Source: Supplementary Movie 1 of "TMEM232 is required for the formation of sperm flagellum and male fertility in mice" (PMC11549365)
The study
The authors delete part of the Tmem232 gene in mice with CRISPR-Cas9 and compare the sperm and testes of knockout (Tmem232-/-) and wild-type (Tmem232+/+) males, to find out what this testis-enriched protein does.

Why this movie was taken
It is one of a pair (Movies 1 and 2) that goes with the computer-assisted assessment of sperm quality. The caption gives only the movie number. From the order of the files and the text, this one is most likely the wild-type sample and Movie 2 the knockout, but the paper does not say so outright. According to the methods, sperm for the motility assay came from the caudal epididymis of 8 to 10-week-old males and were released into PBS at 37 °C for 30 min. The movie is a single grey transmitted-light field of many sperm, with no fluorescent marker. Many frames are repeats (780 frames, about 389 distinct). Frame interval, duration and scale are not given.

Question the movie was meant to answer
Do the sperm in this sample move, and if so, what kind of movement is it and how many of them show it?

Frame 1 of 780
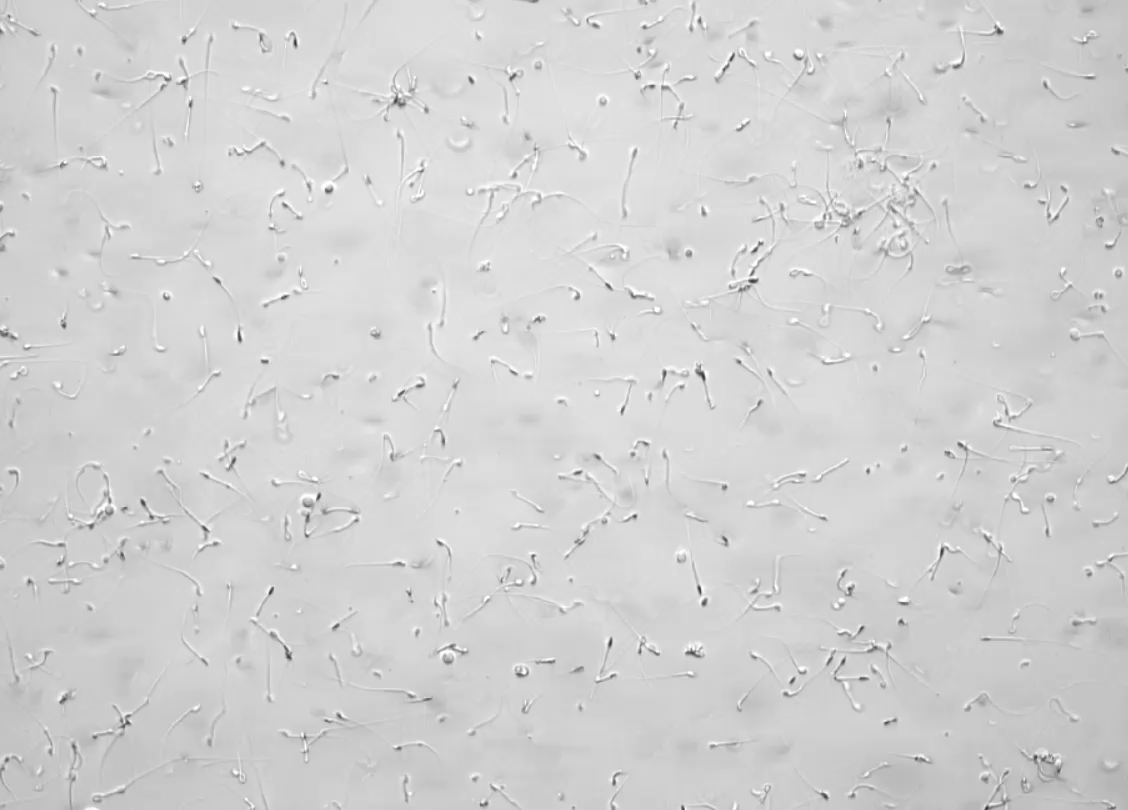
These are mature mouse sperm from the end of the epididymis, each built as a head carrying the DNA, a midpiece packed with mitochondria, and a long, tapering principal piece. A microtubule axoneme runs through the whole tail. From other work, dynein motors slide its doublets to bend the tail, burning ATP from midpiece respiration and from glycolysis along the principal piece. Caudal sperm are held quiet in the male tract and start beating on release, normally through bicarbonate, cAMP and protein kinase A. Plain PBS supplies little bicarbonate, calcium or fuel, so vigorous hyperactivation is not necessarily expected. The experiment asks whether this motor works, and in how many cells, in a sample that is probably wild type.

Here the sperm lie dispersed and pointing every way, with no common heading. Many have an intact head and a stout proximal tail that thins until it is barely visible. Some tails are straight or gently curved, as in a beat or at rest, while others fold into hairpins or loops. Several sperm are tangled into clumps, which may limit their swimming. The small round bodies are probably loose heads, shed droplets or other cells. One still frame cannot separate beating from immobile sperm; displacement and changing tail curvature will.

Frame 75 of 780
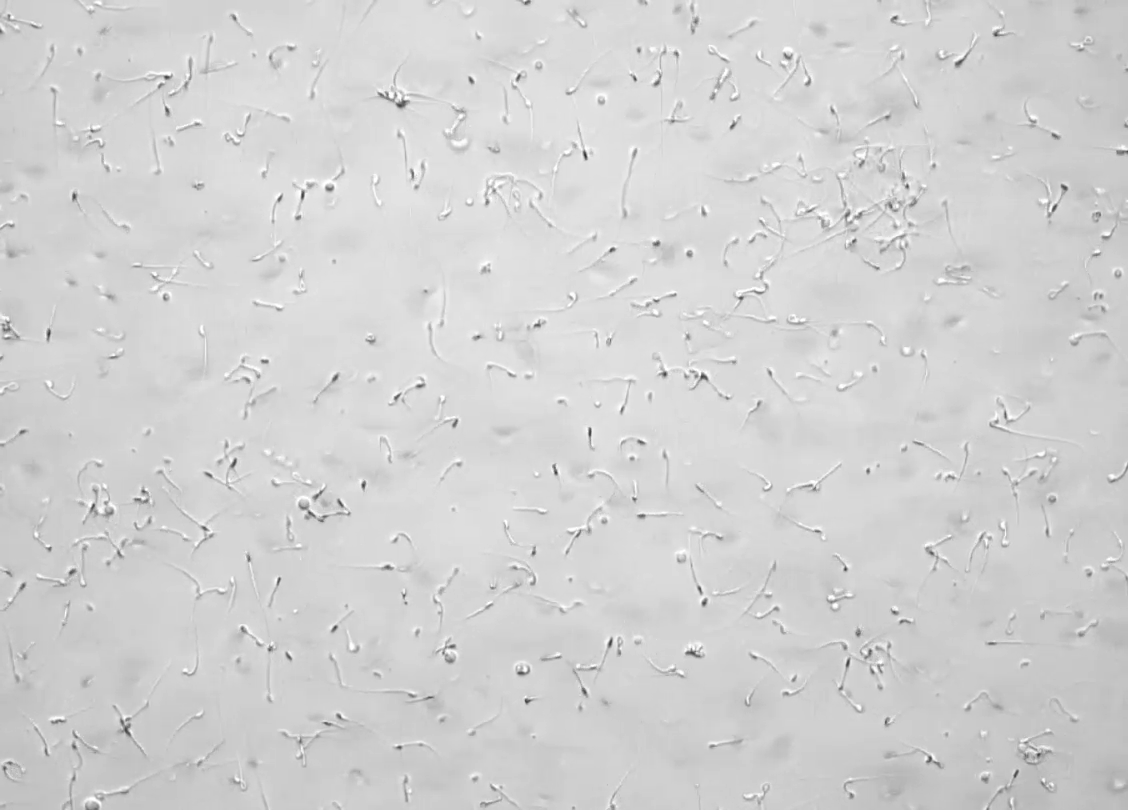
The axonemal motors are working in a large share of these sperm, but few cells get anywhere. Heads swing and tails bend and unbend from frame to frame, yet among the moving heads and bends that can be followed right through, the typical one ends within about a sixth of a sperm's visible length (head plus stout proximal tail) of its start, and nine in ten within about 0.6. The few that advance do so in different directions while the scattered static sperm stay put, so fluid drift is not carrying them. Dynein-powered beating probably drives the motion, with enough ATP even in plain PBS.

Clumps show the same work without travel: in the large tangle and the small star-shaped clump, heads and tails rearrange while each clump keeps its place. These flagella probably beat but are held by neighbours or the glass.

Another group is static, including a straight-tailed sperm below the star-shaped clump's level and some with fixed bends. They may be dead, quiescent or firmly stuck. About six in ten of the features followed are moving, which is a rough guide to the motile share, not a count of cells.

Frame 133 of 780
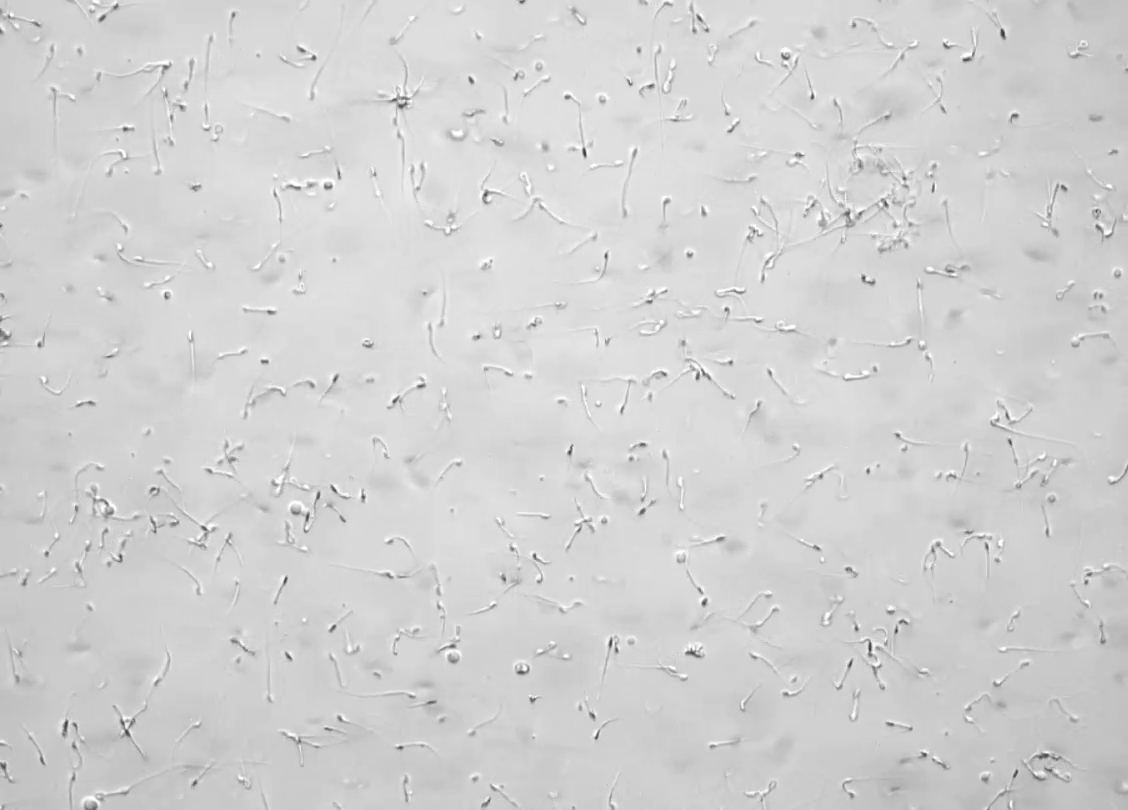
The sperm keep up their motor activity, with no sign over this interval that they are running short of ATP: most moving cells go on bending near where they were, while the static group, including the straight-tailed sperm, keeps its exact posture. A general drop in fuel or a passing fluid current would not divide neighbouring cells so sharply, so the difference probably lies in each cell's viability, activation or attachment.

Held sperm make the flagellar work easier to see. Below the large tangle, a small clump repeatedly refolds around one sperm that hardly moves, and the tangle's loops rearrange without dispersing. Continued bending against an anchor points to working axonemes whose thrust is blocked.

The held group also gains a member: near the tangle's lower edge, a blurred sperm comes into focus about midway and then stays, shifting only slightly in angle. It has probably settled from deeper fluid and caught on the glass, so lack of progress need not mean a failed motor. Net travel stays small, typically about a tenth of a visible sperm length over the interval, so much of the motion is non-progressive.

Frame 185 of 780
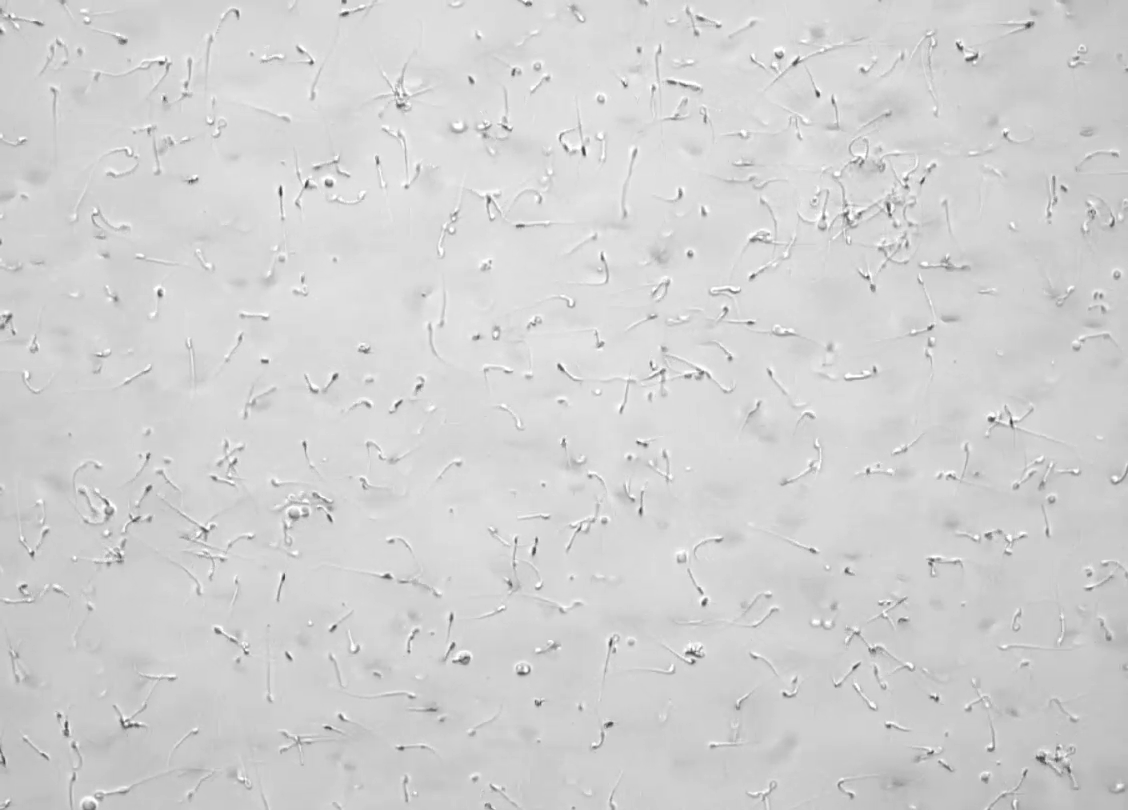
The sample keeps its mixture of beating cells and static cells, and held beating now shows in a single sperm. Between the straight-tailed static sperm and the large tangle, one sperm stays at nearly the same spot while its visible proximal part extends, shortens, hooks and extends again. A reversible bend around a fixed point suggests an active axoneme on a tethered cell, although rolling in and out of focus could add to the shortening. The hairpin and J-shaped sperm nearby hold their shapes, so flow is not bending them all.

The clumps also remain mechanically active: the star-shaped one changes its radiating arms, and the central one spreads and refolds. Low in the field, a round body shifts slightly beside a sperm, perhaps pushed by it, while a neighbouring round body stays put. Most other moving cells bend and swing with little net travel, and the moving share, about six in ten of the features followed, has not fallen.

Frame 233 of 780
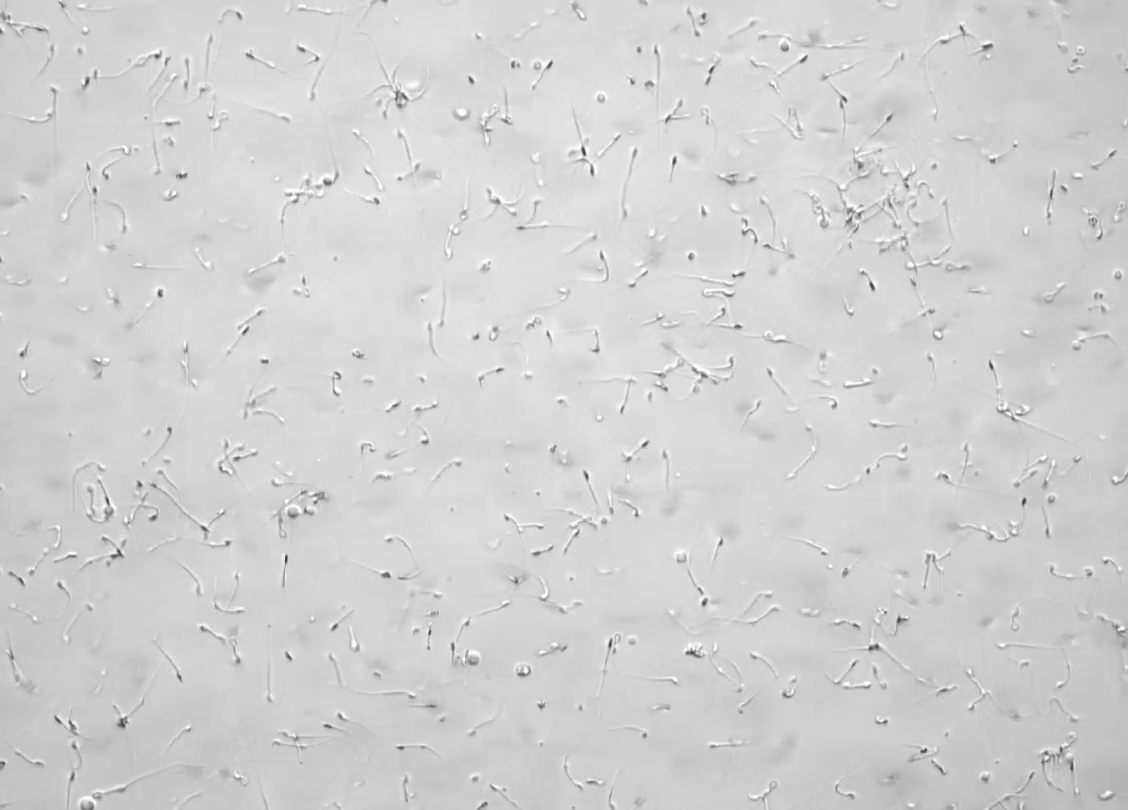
The beating continues with the same division of labour, and anchored flagella remain the clearest evidence that the motors work. In the star-shaped clump, several radiating arms bow and straighten while the dark core holds its place, so bending occurs within attached cells. Between the large tangle and the lower right-hand clumps, one sperm pivots about a nearly fixed lower end, swinging from a slant into an arch. Late in the interval a second sperm, which had been swinging about its own anchor just below, comes to meet that end, and together they form an S. The straight-tailed and J-shaped sperm close by remain unchanged.

This beating probably also stirs the surroundings. A round body beside the star-shaped clump creeps and jiggles a short distance over the interval while another farther along stays put, which suggests local pushing rather than bulk flow. Sperm crowd around another round body below the star-shaped clump and rearrange there, perhaps through sticking or chance collision; this alone does not show attraction.

Net travel stays small for most moving cells, about a sixth of a visible sperm length over the interval, without visible decline in activity.

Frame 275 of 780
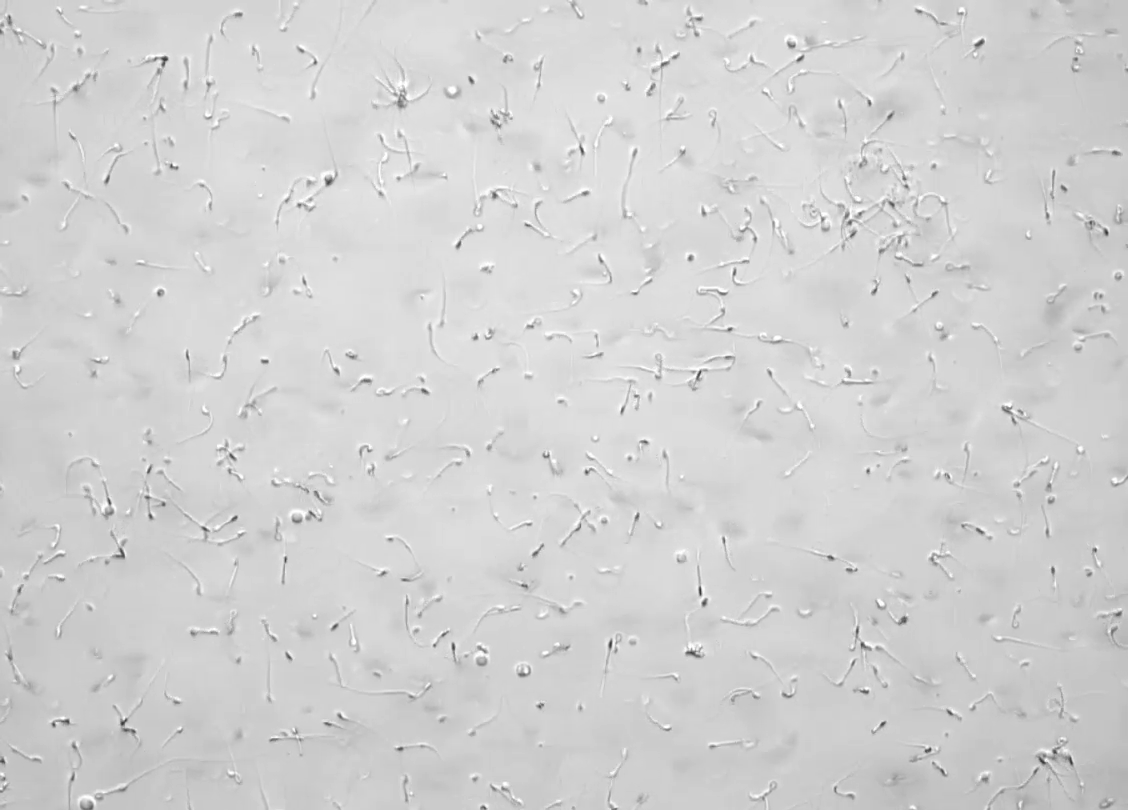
The sperm keep beating, and a tethered cell now shows how a working flagellum can turn without travelling. Midway between the star-shaped clump and a long static pair below it (two sperm lying with heads side by side and tails pointing opposite ways), this cell hangs nearly vertical from a small round body through the first half of the interval, then swings sideways and tilts back partway, with its upper end staying at that body. The static pair, the J-shaped cell and a right-angled tail close by hold their poses, so this is probably axonemal thrust acting around an attachment point. A push from passing swimmers could contribute.

In the clump around the large round body low on the left, sperm compact, refold and finally spread into a curved chain while the body barely moves, so the contacts are loose enough for beating to remodel them. The round body beside the star-shaped clump creeps a little farther, whereas another lower down stays fixed, again favouring local stirring over bulk flow. Other moving cells mostly bend in place, with no evident slowing.

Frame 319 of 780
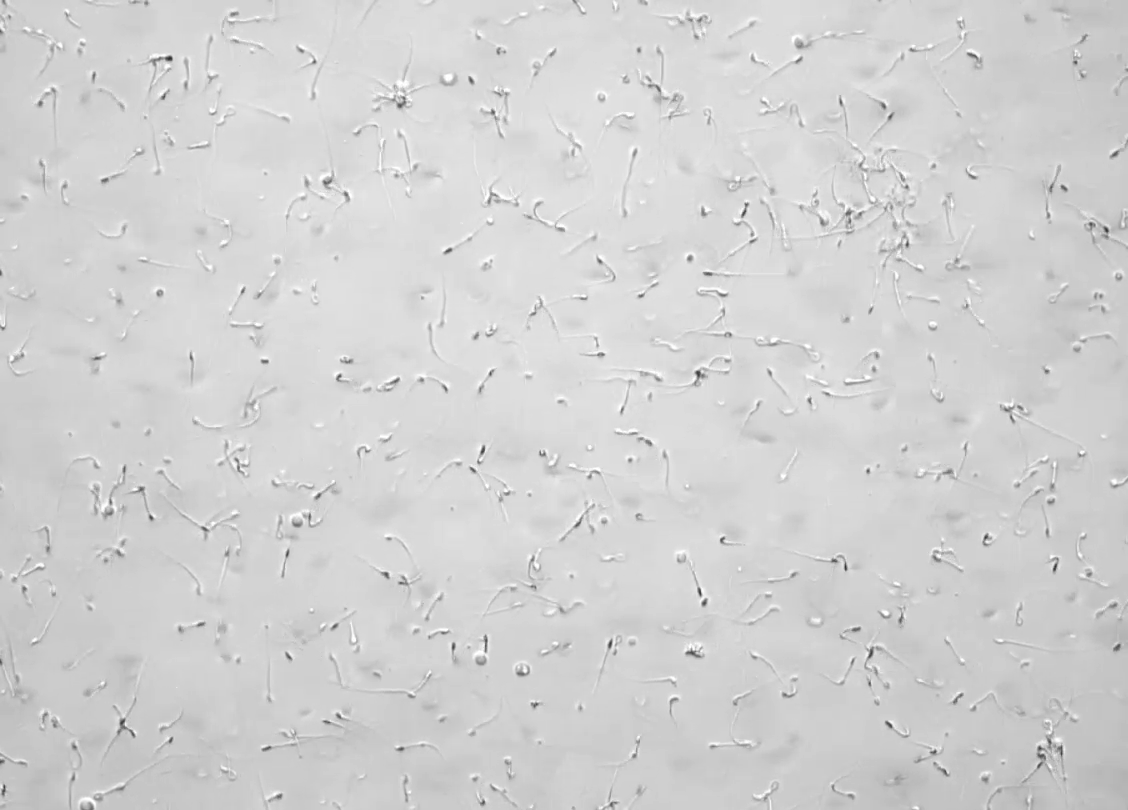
A beating sperm can also fall still while its neighbours keep working. Above the long static pair, one cell is hooked at first, flexes into a deeper curve, then straightens and holds that slant for the second half of the interval, drifting only slightly. Its flagellum has probably been pinned along more of its length or has paused. Local attachment fits better than fuel loss across the sample, because the C-shaped cell beside it keeps opening and closing its bend around much the same place. The pose repeats in successive frames, so a large beat is unlikely to be hidden between views, although small fast beats remain possible.

Just above the right-angled tail, another sperm comes in early and stays, its bend changing around a nearly fixed end. This supports capture of moving cells.

The lower-right clump closes its spread arms into a narrow bundle, opens again and closes once more by the end. Such repeated opening and closing about a fixed knot suggests that its attached tails are beating, not that the clump is tightening. Most moving cells elsewhere gain little ground.

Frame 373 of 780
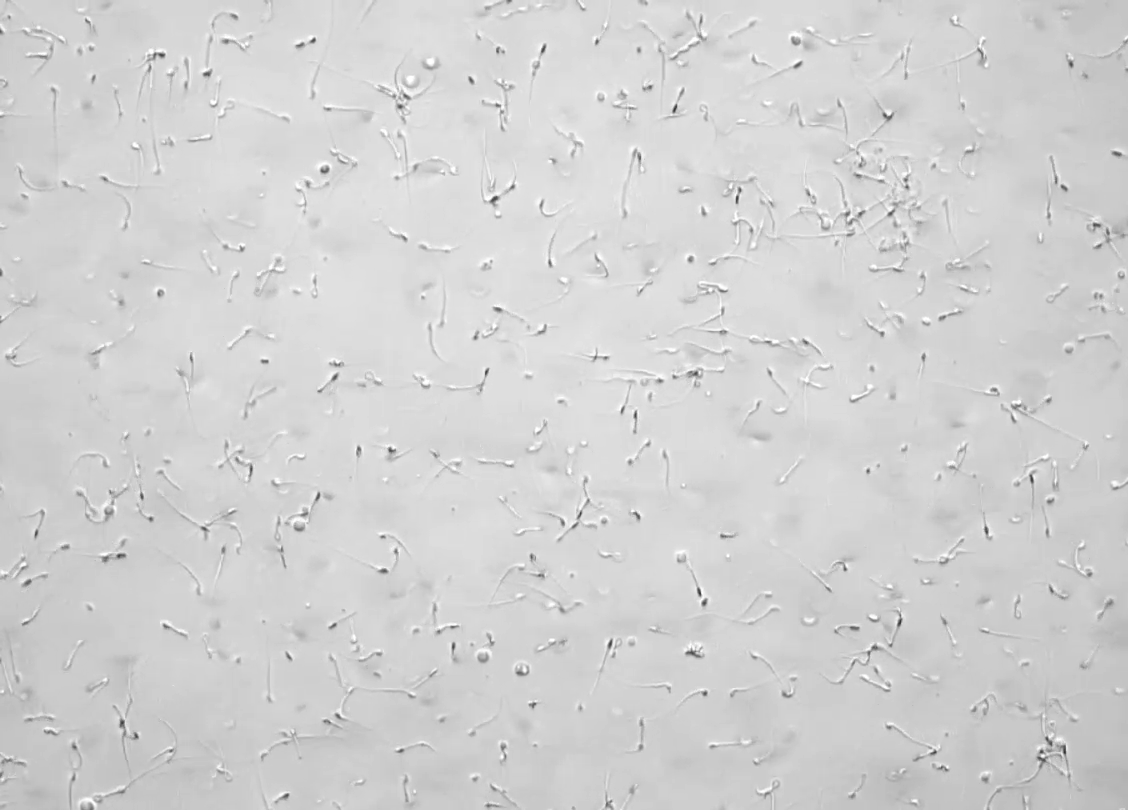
A still sperm turns out not to be a failed one. The cell above the long static pair, which I suggested had been pinned or had paused, holds its pose only briefly, then bends, swings upright and ends lying almost sideways, its lower end staying near the same spot. Its axoneme had probably paused or been held temporarily. The right-angled tail I treated as static also loses its shape abruptly, so part of that group may be intermittently held rather than dead. The long static pair and the straight-tailed sperm still do not change.

Just below, the C-shaped cell's curve gives way to a shorter hook and then a long, nearly horizontal tail, probably sweeping about an attachment.

In the star-shaped clump, the radiating arms fold in and stretch out again as they beat. A second round body, faint at its core at first, becomes clear, while the first, which one arm seems to touch early on, shifts upward alongside. Beating tails probably push or drag them, though refocusing could reveal the second. Elsewhere, moving cells again end close to where they began.

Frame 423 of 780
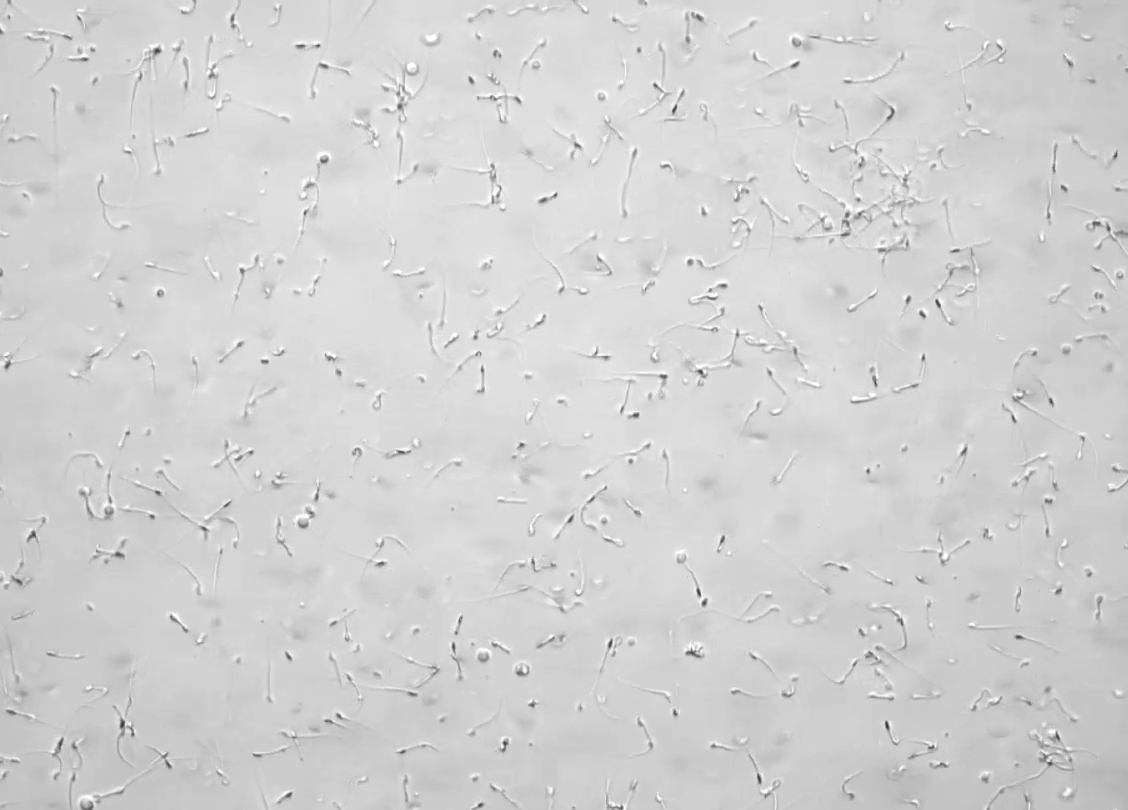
The sperm keep beating, and contacts between them change without cells travelling far. Just under the long static pair below the star-shaped clump, a bent cell touching a short straight sperm breaks contact about midway, folds back and comes to rest as an arch beside it. The short straight sperm was there throughout. The arch then keeps nearly the same pose to the end, probably caught on the glass or a neighbour, so its stillness is weak evidence against a working axoneme. The hooked sperm farther across opens its bend, curls over and ends strongly foreshortened at the same spot. It has probably turned to point through the depth of the fluid, still tethered, and has not swum away. The small V-shaped clump above it repeatedly folds and spreads in place, as expected of active but tethered flagella.

The round bodies beside the star-shaped clump, and another below it, creep slowly the same way. This weakens my reading of local pushing: slow drift of loosely held bodies may contribute. It cannot explain sperm bending in many directions. Activity shows no clear slowing, and net travel stays small.

